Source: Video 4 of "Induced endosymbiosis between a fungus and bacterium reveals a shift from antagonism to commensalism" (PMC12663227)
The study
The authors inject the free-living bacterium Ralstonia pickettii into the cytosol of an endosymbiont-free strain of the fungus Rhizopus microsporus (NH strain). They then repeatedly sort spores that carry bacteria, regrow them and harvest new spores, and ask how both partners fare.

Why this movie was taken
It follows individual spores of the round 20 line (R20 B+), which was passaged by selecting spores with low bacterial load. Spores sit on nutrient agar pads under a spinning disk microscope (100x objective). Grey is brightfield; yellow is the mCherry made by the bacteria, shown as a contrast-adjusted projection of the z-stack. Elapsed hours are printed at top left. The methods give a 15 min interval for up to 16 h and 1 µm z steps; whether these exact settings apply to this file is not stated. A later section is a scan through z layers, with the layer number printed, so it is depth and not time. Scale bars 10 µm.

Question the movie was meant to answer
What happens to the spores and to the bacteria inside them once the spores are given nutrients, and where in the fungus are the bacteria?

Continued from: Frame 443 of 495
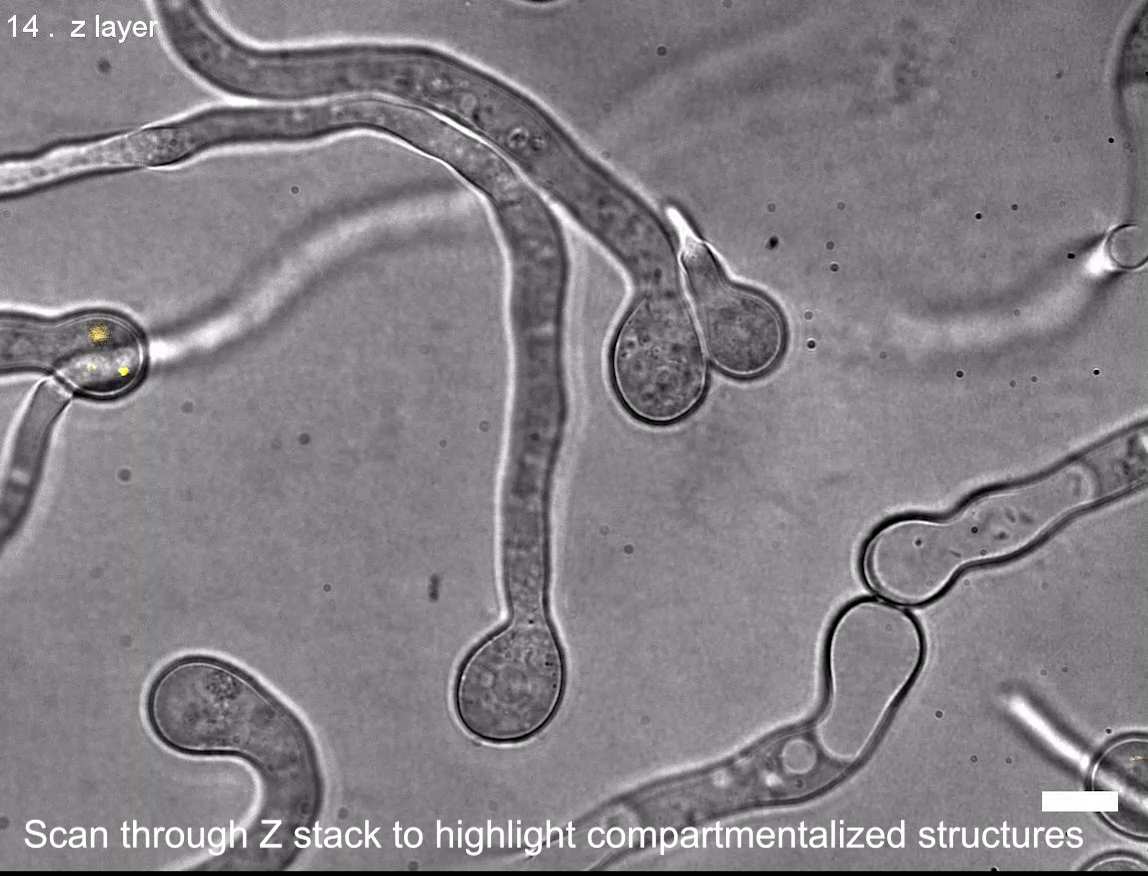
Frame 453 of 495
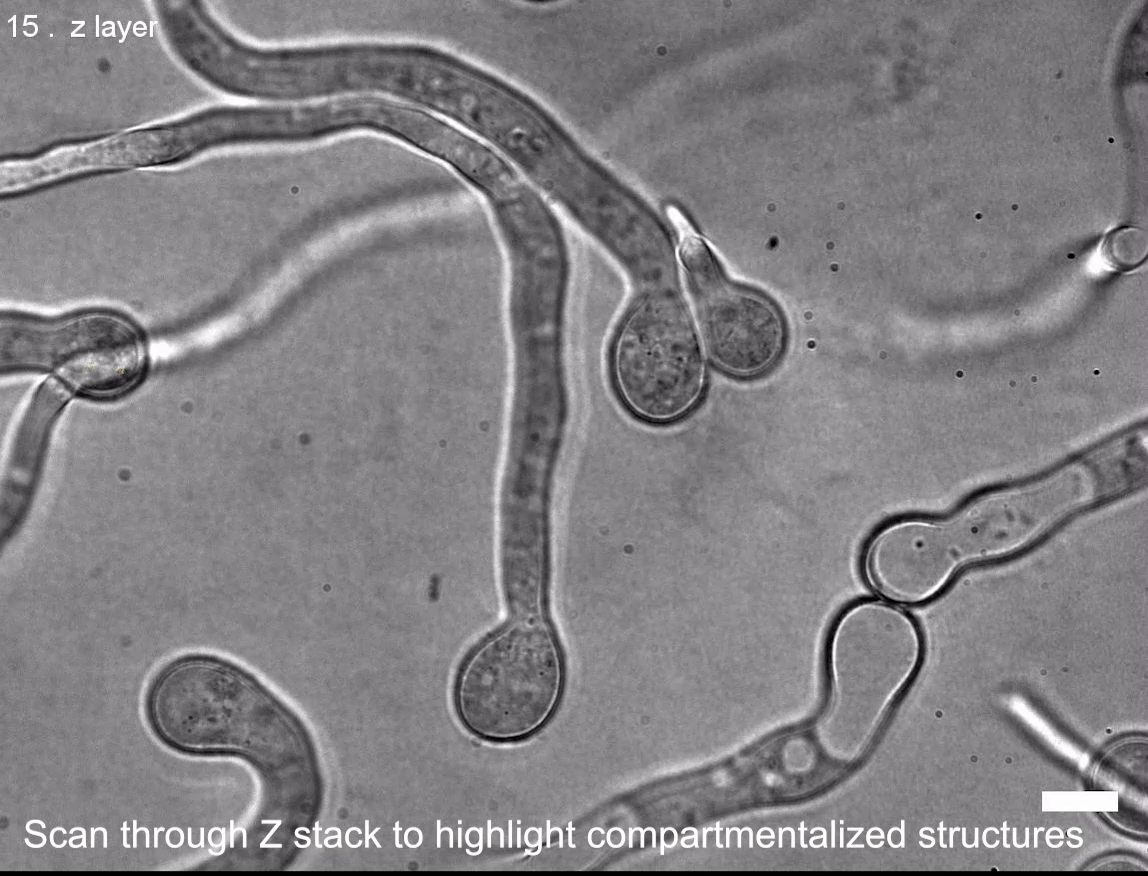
The fungal bacteria sit within a limited span of depth, and this layer has nearly left it behind; again only focus has moved. In the leftmost germling, the main packet's mCherry is gone after about eight layers, and the bright neighbouring group drops to a few faint specks. This second group was thus thin in depth, probably one or a few cells, since it had only become distinct around layer eleven. The hypha crossing outside remains blurred as these bacteria fade, but its course slopes through the agar, so the part overlapping the spore need not share the depth of the part beyond it. Host spore and crossing hypha both remain possible homes.

The streak in the spore at the lower right edge also disappears. In the bent germling, the granular patch finally softens two layers after its mCherry faded, so it extends beyond its detectable bacteria.

The comparison germling stays negative, with only a faint round body left. The right-hand compartments keep their fronts, and the upper one's few visible bodies still lack mCherry.

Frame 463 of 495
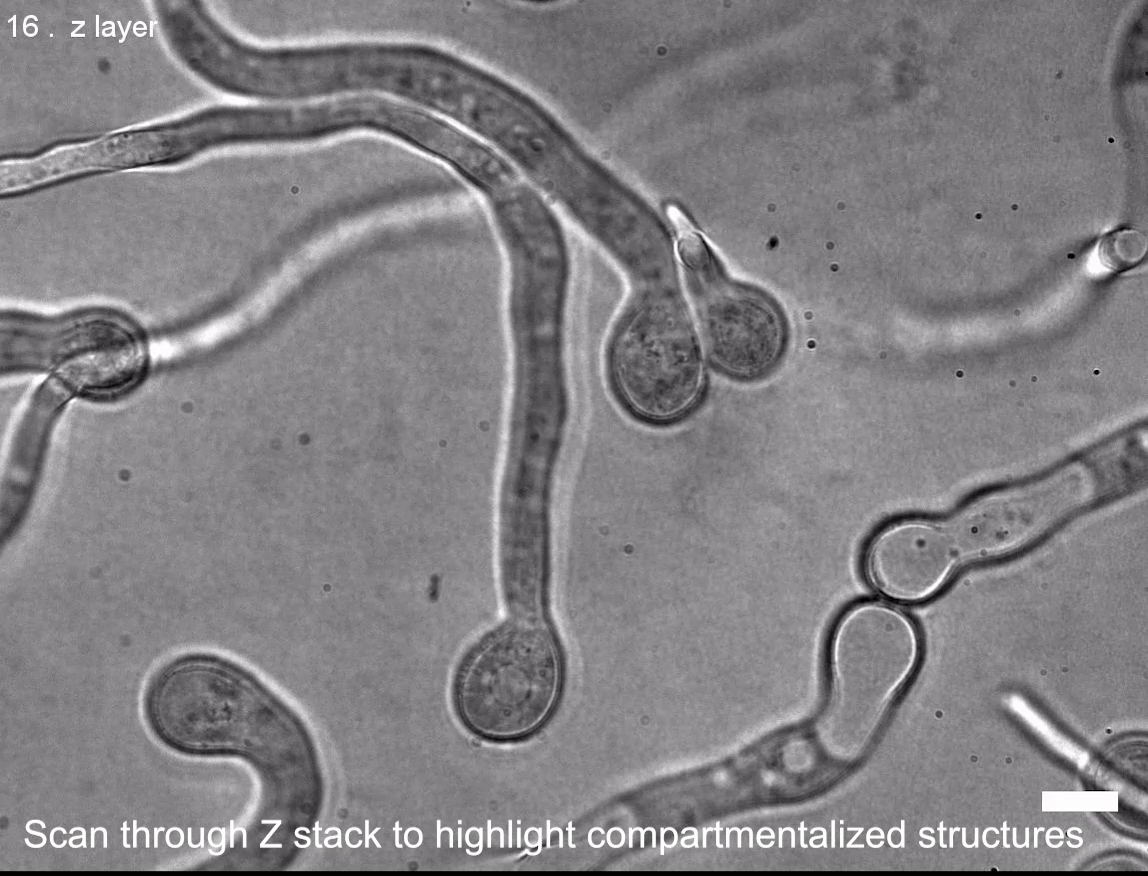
The scan has now passed beyond the detectable bacteria: the leftmost germling's last faint mCherry specks are gone, and no host shows signal in this layer. Only depth has changed, so this is not bacterial loss. Across the scan, each host's labelled bacteria ended at a different depth, as expected for separate packets and scattered cells rather than a population filling the cytoplasm.

The comparison germling again shows a ring in its spore body, but faint concentric outlines also appear in other spores here. That favours a focus effect of the curved spore over a real compartment, at least for this ring.

The right-hand clear compartments differ from these outlines, because their curved fronts hold position even at this depth, so the fungus has probably formed real boundaries there. The upper one still contains a few dark, unlabelled bodies, some perhaps seen out of focus. Since they never gained mCherry during the scan, dead or non-expressing bacteria remain plausible, but fungal debris is not excluded.

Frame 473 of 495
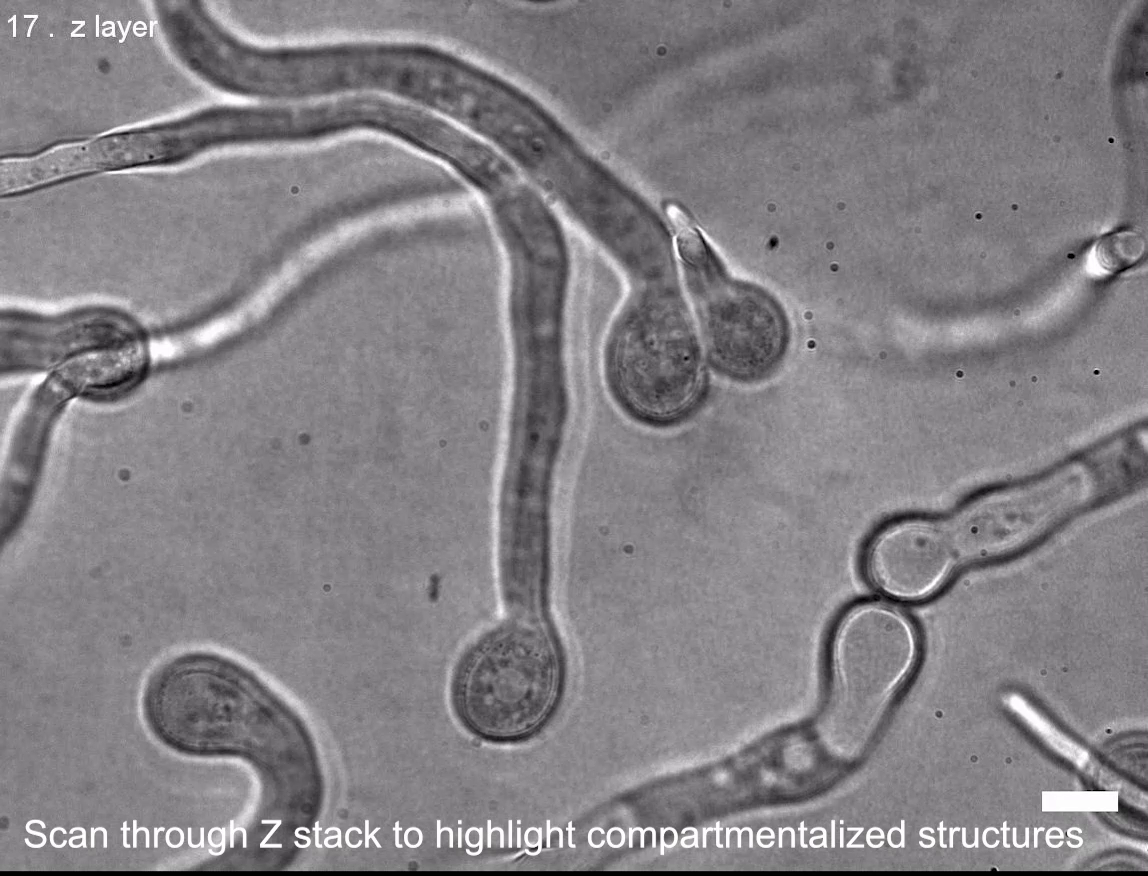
The leftmost spore is crossed by a foreign hypha, and this layer shows how the two overlap; only depth has changed. A granular tube enters from the sharper hypha below, curves across the spore's pale half and lines up with the blurred hypha leaving the far side, as a tube sloping through the agar would. This matches the hypha that came from outside the field and reached the spore at about 7.75 h, more than two hours after the spore had put out its own germ tube. The deeper mCherry group may have belonged to this hypha rather than the spore.

No labelled bacteria are detectable here. The comparison germling nevertheless shows dark granules arranged around a pale rounded centre, possibly fungal organelles around a vacuole, although focus on the curved spore could contribute. A granular ring alone is therefore poor evidence for bacteria.

The right-hand compartments keep their fronts, and the upper one's remaining bodies still lack mCherry.

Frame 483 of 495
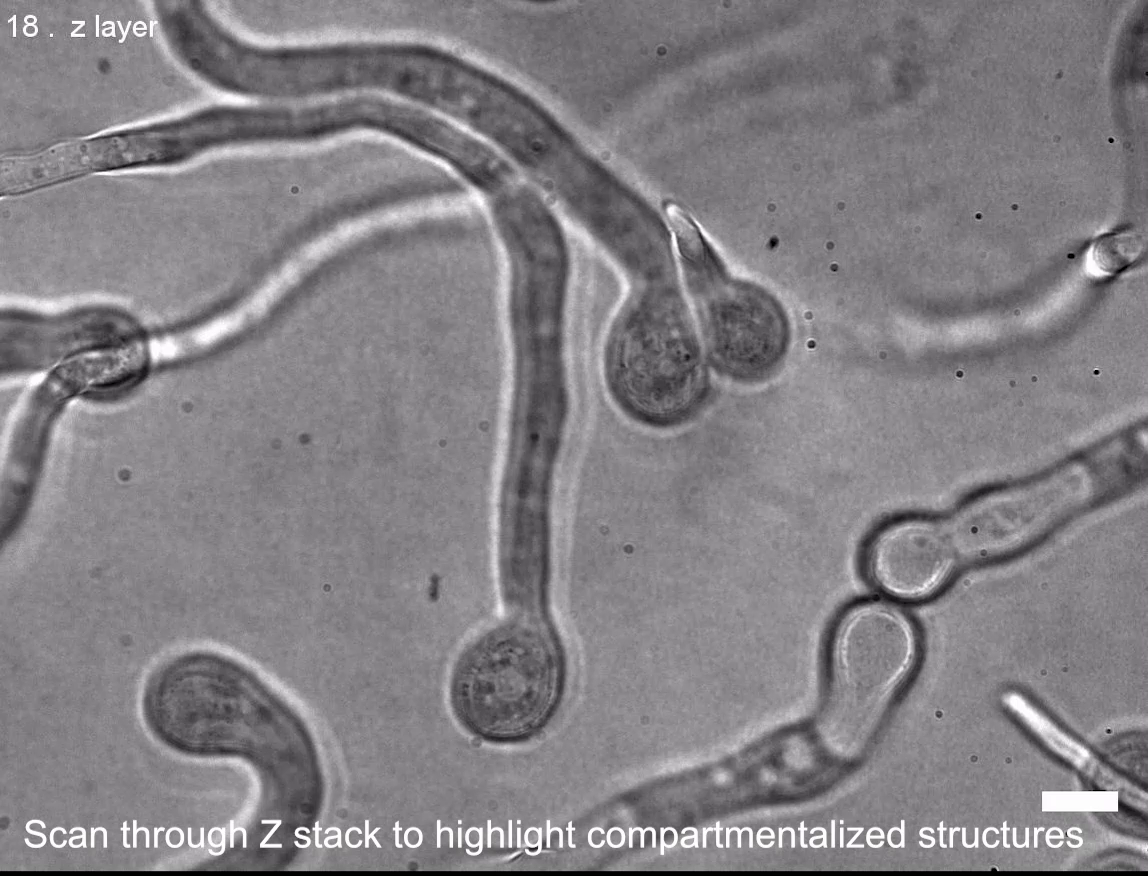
Neither partner changes here, since only depth advances by one layer, and no labelled bacteria are detectable. In the comparison germling, the granules I read as possibly surrounding a vacuole now break into concentric arcs. Similar arcs appear in the central spore and its partner, so light bending through the curved spore explains that ring better than a compartment does.

The hypha crossing the leftmost spore keeps its course, and its fine granules now look crisper toward the spore's far side, where it meets the blurred hypha. That fits one tube sloping through the depth, as its arrival and crossing earlier in the movie already showed.

The right-hand clear compartments keep their curved fronts, but most of the upper one's bodies have softened into faint outlines, as contents left behind by focus would. One sharp dark dot persists at its tube base; it was there in the agar before the tube grew over the spot, so it is not a bacterium.

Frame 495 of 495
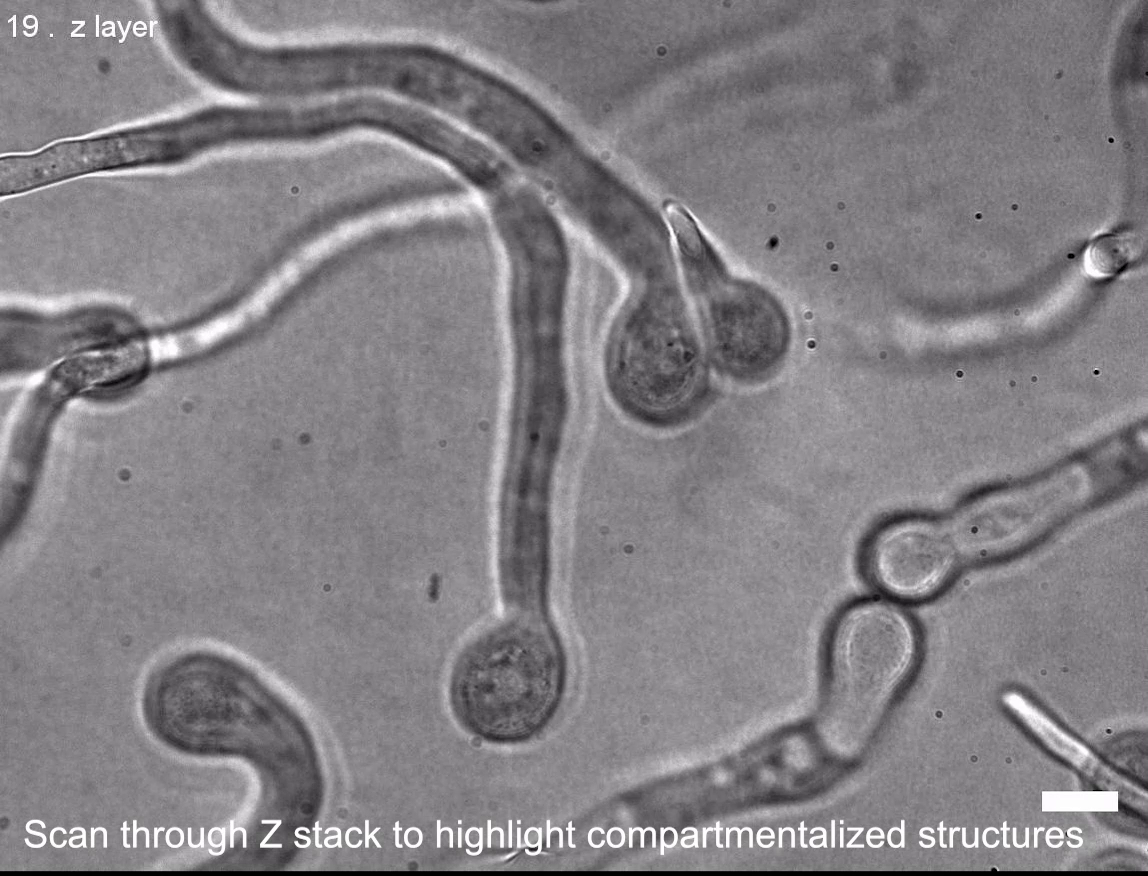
The fungus and its bacteria do not change here: focus moves one last layer and then holds, and no labelled bacteria are detectable. The comparison germling's hypha slopes through the agar, so this layer brings the walls and fine granules of its far stretch into sharper view, still without mCherry. Its spore again shows granules around a pale centre, while arcs in the central spore's partner fade. Such layer-by-layer changes favour optics over real compartments for these rings. The right-hand clear compartments keep their curved fronts.

Taken together, the movie shows that loaded spores can germinate, that mCherry first spreads into germ tubes and then falls sharply after 9 h, and that mCherry-retaining bacteria persist at 15 h, mostly in tight rounded packets, with a few in hyphae. The outlined bodies that shrank around bacteria at 11 to 13 h make vacuolar confinement likely in at least two germlings, although no membrane is marked. The right-hand pair suggests another outcome, loss of most signal alongside clear compartments, though whether the fungus killed those bacteria or they stopped expressing mCherry stays open.

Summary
*Rhizopus* spores leave dormancy on nutrients, swell, polarise and feed a growing hypha, while *Ralstonia* inside must grow, travel along or be contained. At 0 h, seven of eight spores carried mCherry-labelled bacteria, which shifted inside intact walls within 15 min. Germ tubes appeared from 3.75 h, and seven spores clearly germinated by about 8 h; the eighth, cut by the frame edge, is unclear. Bacteria entered germ tubes from about 5 h, and projected mCherry area rose from about 85 to 150 µm² by 6 to 7 h, then fell to 10 to 30 µm² after 11 h.

From 11 to 13 h, sharply outlined round bodies holding bacteria shrank to 5 or 6 µm in two germlings, leaving the tight packets seen at 15 h. A few bacteria lay in hyphae 40 to 50 µm from the spore. The right-hand pair lost most mCherry and formed clear compartments. The remaining movie scans the 14.75 h germlings in depth.

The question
Partly answered. Loaded and unloaded spores alike swell and germinate, so bacteria did not prevent outgrowth here. In one field of a companion movie of an unpassaged line, only one of about 17 spores formed a germ tube by 13 h and another shed bacteria, which would fit adaptation over passages, though imaging conditions may differ. In a related pairing with *Mycetohabitans*, germination of loaded spores rose from 6.3% to 75% over ten rounds (PMC11560845).

Bacteria probably multiply early, then mCherry declines. Growth and death cannot be measured: the stretched projection merges cells, and rods outlasted their mCherry in one germling.

Location is answered at the level of anatomy: spore bodies, necks and, sparsely, hyphae (frames 353 to 443). Round outlines around bacteria (frames 223 to 258) make vacuoles likely, but no marker shows a membrane. One deep group at the leftmost spore may belong to a foreign hypha that crossed it at about 7.75 h.

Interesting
First, compartments gather bacteria by shrinking, and the mCherry-free spore's vacuole shrinks at the same time (frames 223 to 258). The fungus may thus trap bacteria through a change it makes anyway. Confidence is good for the shrinkage, moderate for the vacuole. A vacuole-membrane marker would test it.

Second, the lower right-hand clear compartment's front moved about 7 µm between 12.75 and 15 h, so it is probably a vacuole or retreating cytoplasm, not a septum. The upper front stayed nearly still, so a septum is possible there; this fungus walls off dense *E. coli* with septa (PMC11560845). Wall dye and bacterial viability stains would help.

Third, load does not predict germination order: three loaded spores germinated before the mCherry-free one, while the latest were the smaller spores. Size or quality may matter more. Confidence is low with seven spores; many size-matched spores would be needed.

